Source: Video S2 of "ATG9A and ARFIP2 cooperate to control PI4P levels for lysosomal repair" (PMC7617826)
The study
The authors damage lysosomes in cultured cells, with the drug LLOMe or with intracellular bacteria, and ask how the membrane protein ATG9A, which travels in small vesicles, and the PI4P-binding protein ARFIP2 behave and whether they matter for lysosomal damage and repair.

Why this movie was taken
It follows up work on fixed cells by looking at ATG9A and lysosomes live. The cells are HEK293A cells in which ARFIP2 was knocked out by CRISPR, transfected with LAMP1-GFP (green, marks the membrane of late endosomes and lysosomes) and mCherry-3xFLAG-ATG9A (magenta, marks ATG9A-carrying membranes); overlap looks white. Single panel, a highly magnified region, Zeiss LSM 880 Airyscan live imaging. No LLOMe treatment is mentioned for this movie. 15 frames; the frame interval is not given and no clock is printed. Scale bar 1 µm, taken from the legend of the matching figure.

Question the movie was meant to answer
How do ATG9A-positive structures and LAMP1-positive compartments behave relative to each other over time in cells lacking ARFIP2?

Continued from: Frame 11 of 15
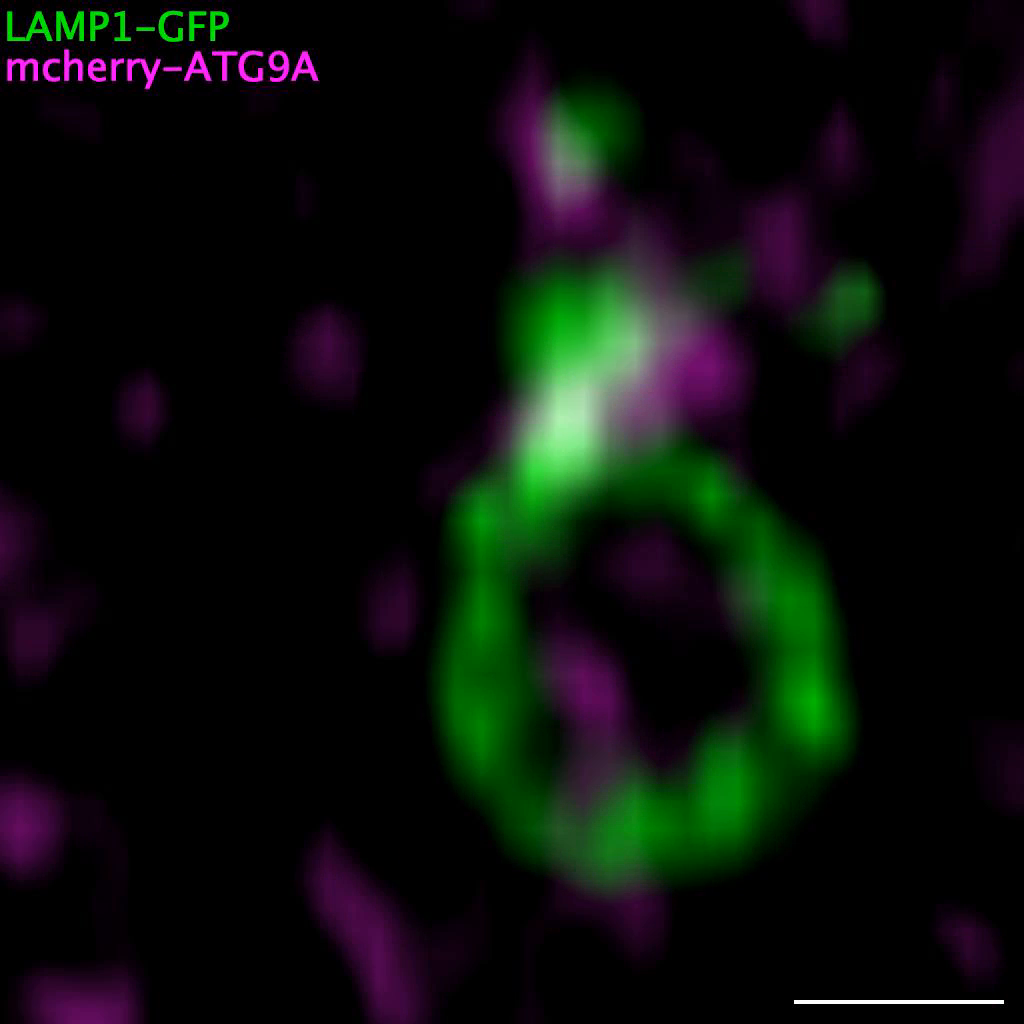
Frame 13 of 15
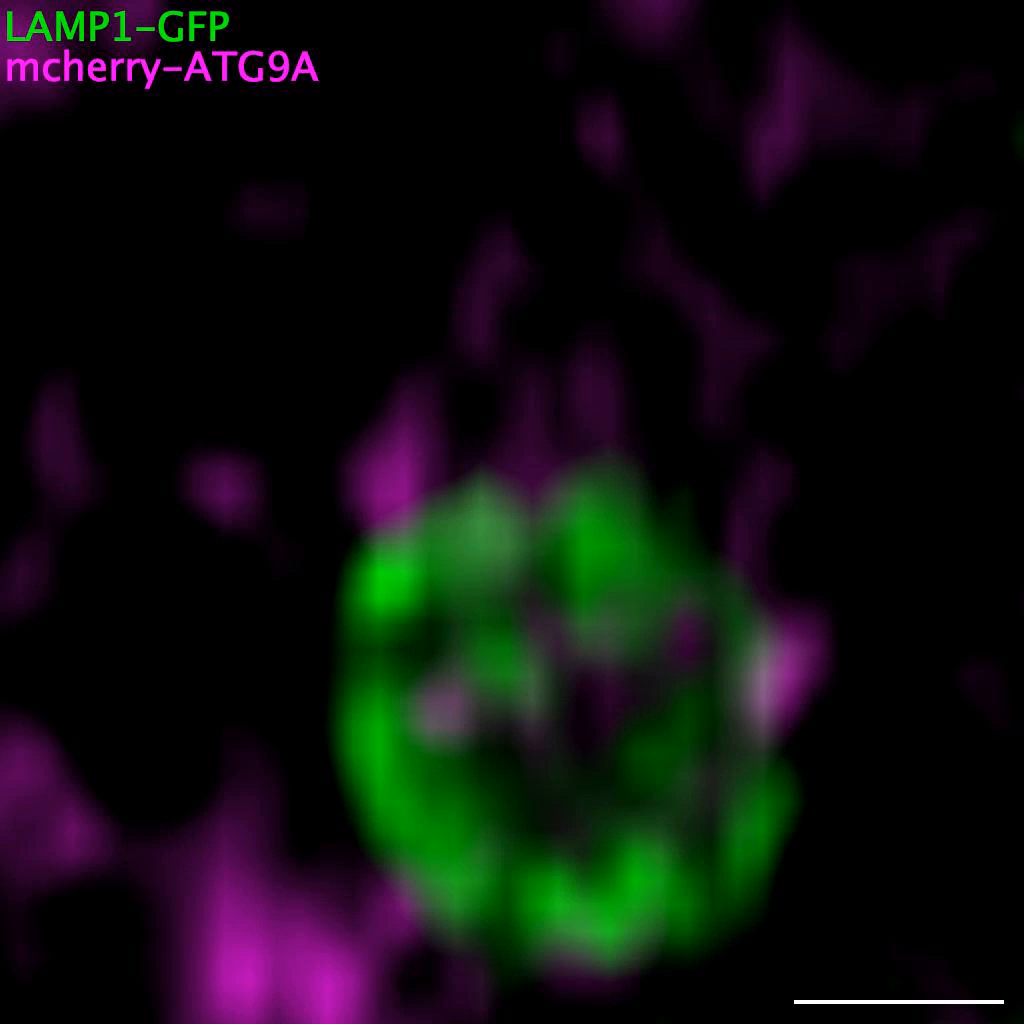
The vacuole has lost its apical projection and rounded up, ending the ATG9A overlap that had lasted there for about three frames. ATG9A first concentrated into an intense spot on the shortened projection, overlapping LAMP1 over the vacuole's teardrop-shaped tip; one frame later both were gone. The projection may have been reabsorbed, pinched off, or left the focal plane. If that ATG9A had merged into the vacuole, the rim should have gained it, but most of the rim remains LAMP1-dominated.

LAMP1 patches now fill much of the interior, some beside ATG9A. Folded or internal membrane could produce these, but so could a focal plane grazing the vacuole's surface, which would also hide the projection.

A new contact has meanwhile strengthened on the side wall: weak ATG9A in a LAMP1-poor stretch became a compact body overlapping the rim. Another ATG9A body abuts the opposite shoulder, and larger ATG9A membranes have gathered near the base. Loss of ARFIP2 thus still permits repeated contact.

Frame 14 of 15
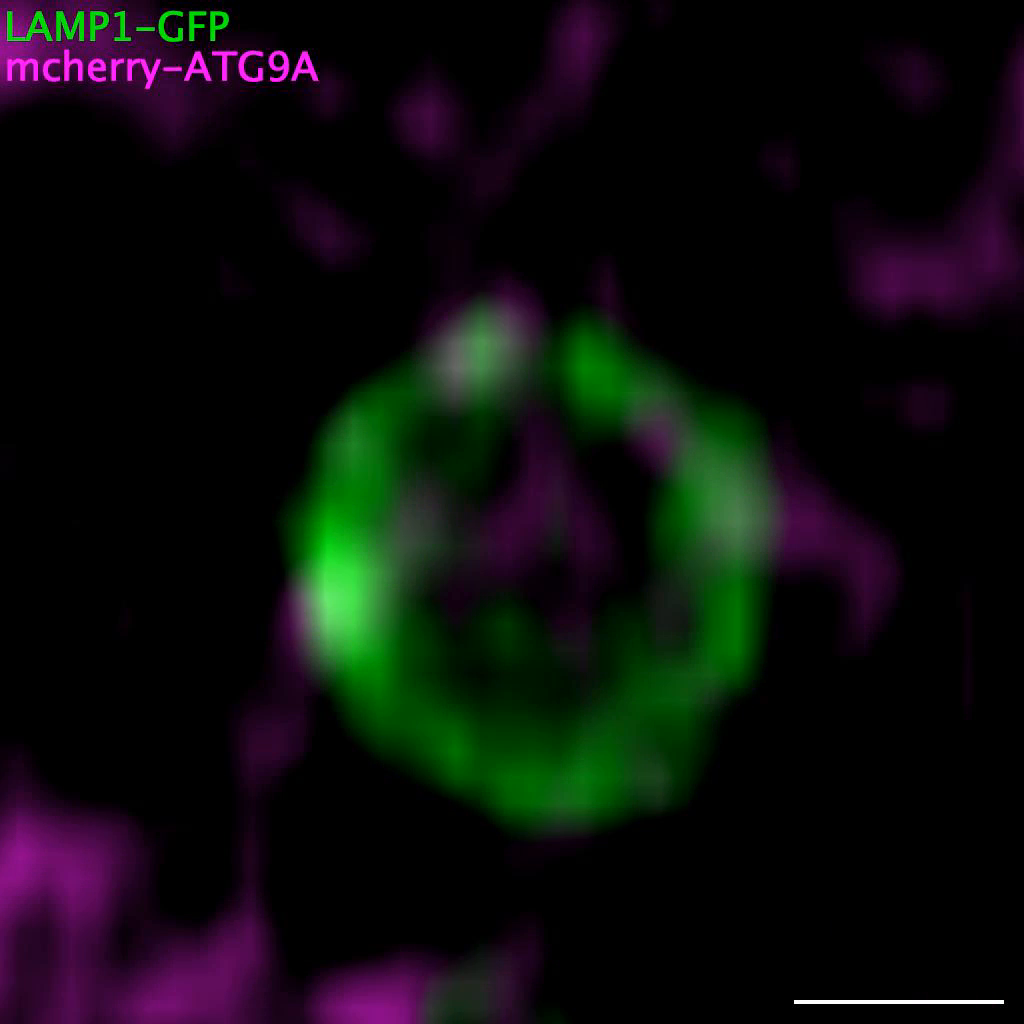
The vacuole has moved about 0.7 µm within one frame, toward the side where its projection had been, probably carried by motors or by cytoplasmic movement. The large ATG9A membranes near its base did not keep pace, so their gathering there was mostly proximity rather than firm attachment. A thin ATG9A strand still runs from them toward the side wall, ending where LAMP1 is brightest and the signals overlap slightly, as a tether or a chance alignment would.

Most of the LAMP1 patches inside have cleared, leaving a cleaner ring around weak ATG9A. This favours a grazing focal plane over lasting internal membrane. The projection has not returned in this clearer section, making reabsorption or detachment somewhat more likely.

On the opposite wall, the compact ATG9A body has given way to a weaker, outward-trailing structure, with faint overlap in the rim. A new overlapping spot sits at the apex beside a LAMP1 gap. Without ARFIP2, contacts still turn over locally, with no ATG9A spread around the rim.

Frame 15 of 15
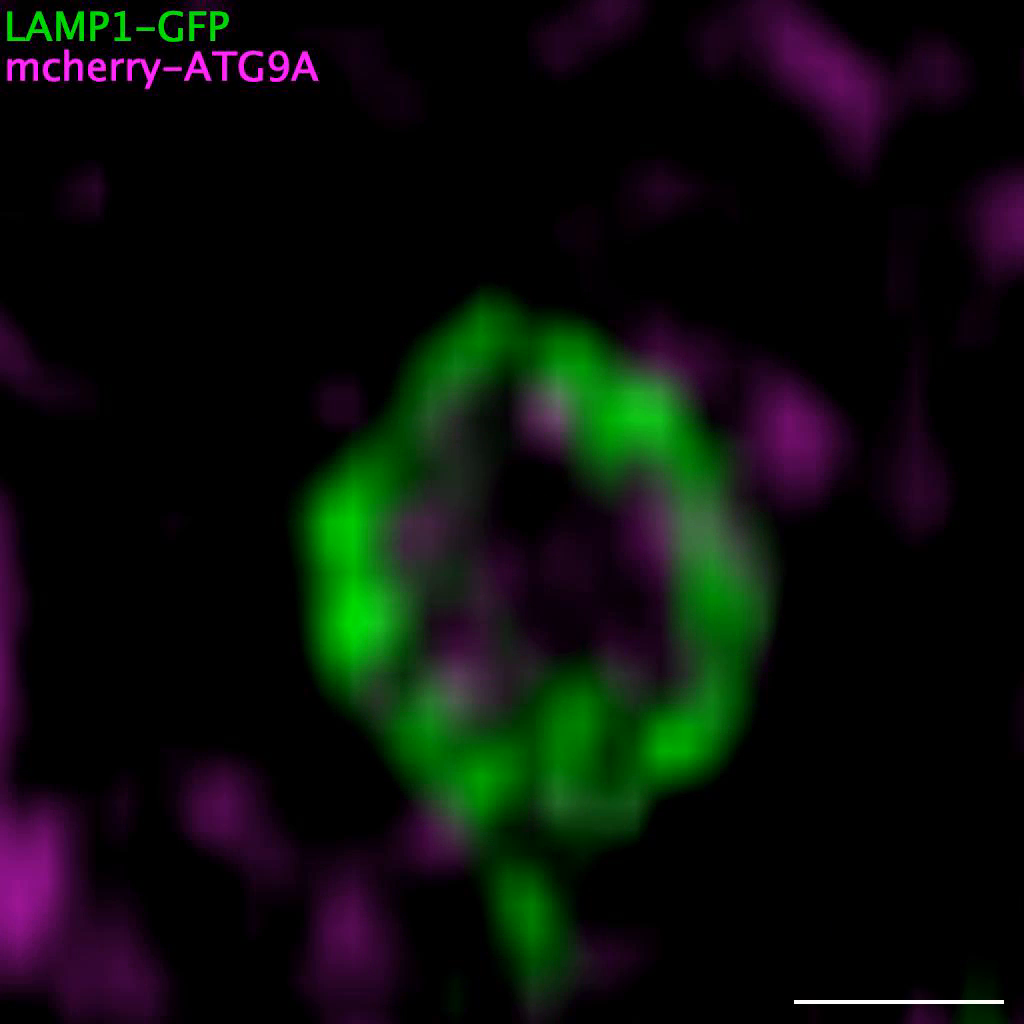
The vacuole now has a LAMP1-positive extension or neighbour at its base, about 0.7 µm long and almost free of ATG9A. It tapers toward the rim across a dim junction, fitting either a tubule being drawn out or a separate late endosome arriving. A faint LAMP1 spot lay beyond the base one frame earlier, which makes arrival plausible. Beside it, LAMP1 turns inward between dimmer stretches of rim, perhaps an infolding or a tilted section.

ATG9A contacts have turned over again. The strand to the side wall is gone, and the overlap at the apex has cleared as LAMP1 filled most of the gap there. The trailing ATG9A structure opposite has been replaced by a compact body just off the shoulder, yet faint overlap in that wall persists, so a little ATG9A may remain there. Other ATG9A spots line the rim's inner face.

Without ARFIP2, then, ATG9A repeatedly reaches this organelle, mostly in brief local contacts. Whether ARFIP2 normally limits them needs a control cell.

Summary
LAMP1 outlines a late endosome or lysosome about 2 by 2.4 µm, while ATG9A marks mobile membranes that repeatedly approach it. In other work, ATG9A vesicles carry ARFIP2 and PI4-kinases, and lose part of those kinases in starved cells without ARFIP2 [PMC6504893]; one of them, PI4K2A, makes the PI4P used in lysosome repair [PMC13661268]. Here ARFIP2 is absent and no damage was reported. Times are frame numbers, as the interval is unknown.

ATG9A membrane abutted one end in frame 1, lay beside or along a side wall in frames 2–4 and was gone from it by frame 5. In frame 6 ATG9A crossed the vacuole and overlapped both opposite walls, then faded. A compact ATG9A body sat on a LAMP1-bright shoulder in frame 7, joined to the bright neighbour by an ATG9A strand; it lost most of its LAMP1 overlap by frame 9 and left by frame 10. The vacuole's apex extended from frames 9 to 11, with ATG9A overlapping it in frames 10–12, and was round again by 13. Another ATG9A body met the side wall in frame 13. The vacuole moved about 0.7 µm in frame 14, and a LAMP1 extension appeared at its base in frame 15, where a thinner LAMP1 process had shown in frame 12. LAMP1 gaps were transient and give no clear sign of rupture.

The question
The movie answers this partly. Without ARFIP2, ATG9A-positive membranes still reach a LAMP1 compartment, touch it locally and usually leave within one to three frames (2–5, 7–10, 10–13). ATG9A does not visibly spread around the whole rim after any contact, which favours reversible apposition over full fusion, although limited exchange or kiss-and-run would escape detection. Association also varies: a small neighbouring body holds both markers in every frame from 1 to 9, although its LAMP1 dips in frames 2–3. A single optical section cannot separate docking from membrane passing above or below.

Video S1 of the same paper, with the same two markers, looks different: ATG9A bodies stay at two or three sites on one LAMP1 vacuole through about ten distinct frames. If that is an ARFIP2-containing cell, contacts would be shorter-lived without ARFIP2. Its genotype and both frame intervals are unknown here, and each video shows one vacuole with overexpressed markers, so this is a lead and not a result.

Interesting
1. The vacuole forms LAMP1 extensions at its apex (9–12) and base (12, 15). These could be tubules used in lysosome reformation, or docking late endosomes. In frame 11 the apical one nearly reached a LAMP1 vesicle that was no longer seen in frame 12, when it may have fused or left focus. Confidence is moderate that the extensions exist, low on identity. Fast volumetric imaging, with microtubule or kinesin inhibition, would test this.

2. The small neighbour holds a bright ATG9A core, with LAMP1 partly to one side (1, 6–9). It may be a degradative compartment where acid-resistant mCherry accumulates, rather than a site of active ATG9A traffic. The ATG9A strand linking it to the docked body in frames 7–8 argues somewhat for traffic. Confidence is low to moderate. An untagged-ATG9A antibody, lysosomal protease inhibitors and correlative electron microscopy could distinguish these.

3. ATG9A membranes curve around unlabelled spaces near the vacuole: open arcs in frames 6, 7 and 9, and curved edges in 5 and 13. They could be recycling-endosome or Golgi tubules, membrane pressed around another organelle, or, less likely, phagophore-associated membrane. Confidence is low. Co-imaging with LC3, WIPI2, transferrin receptor and a Golgi marker would help.

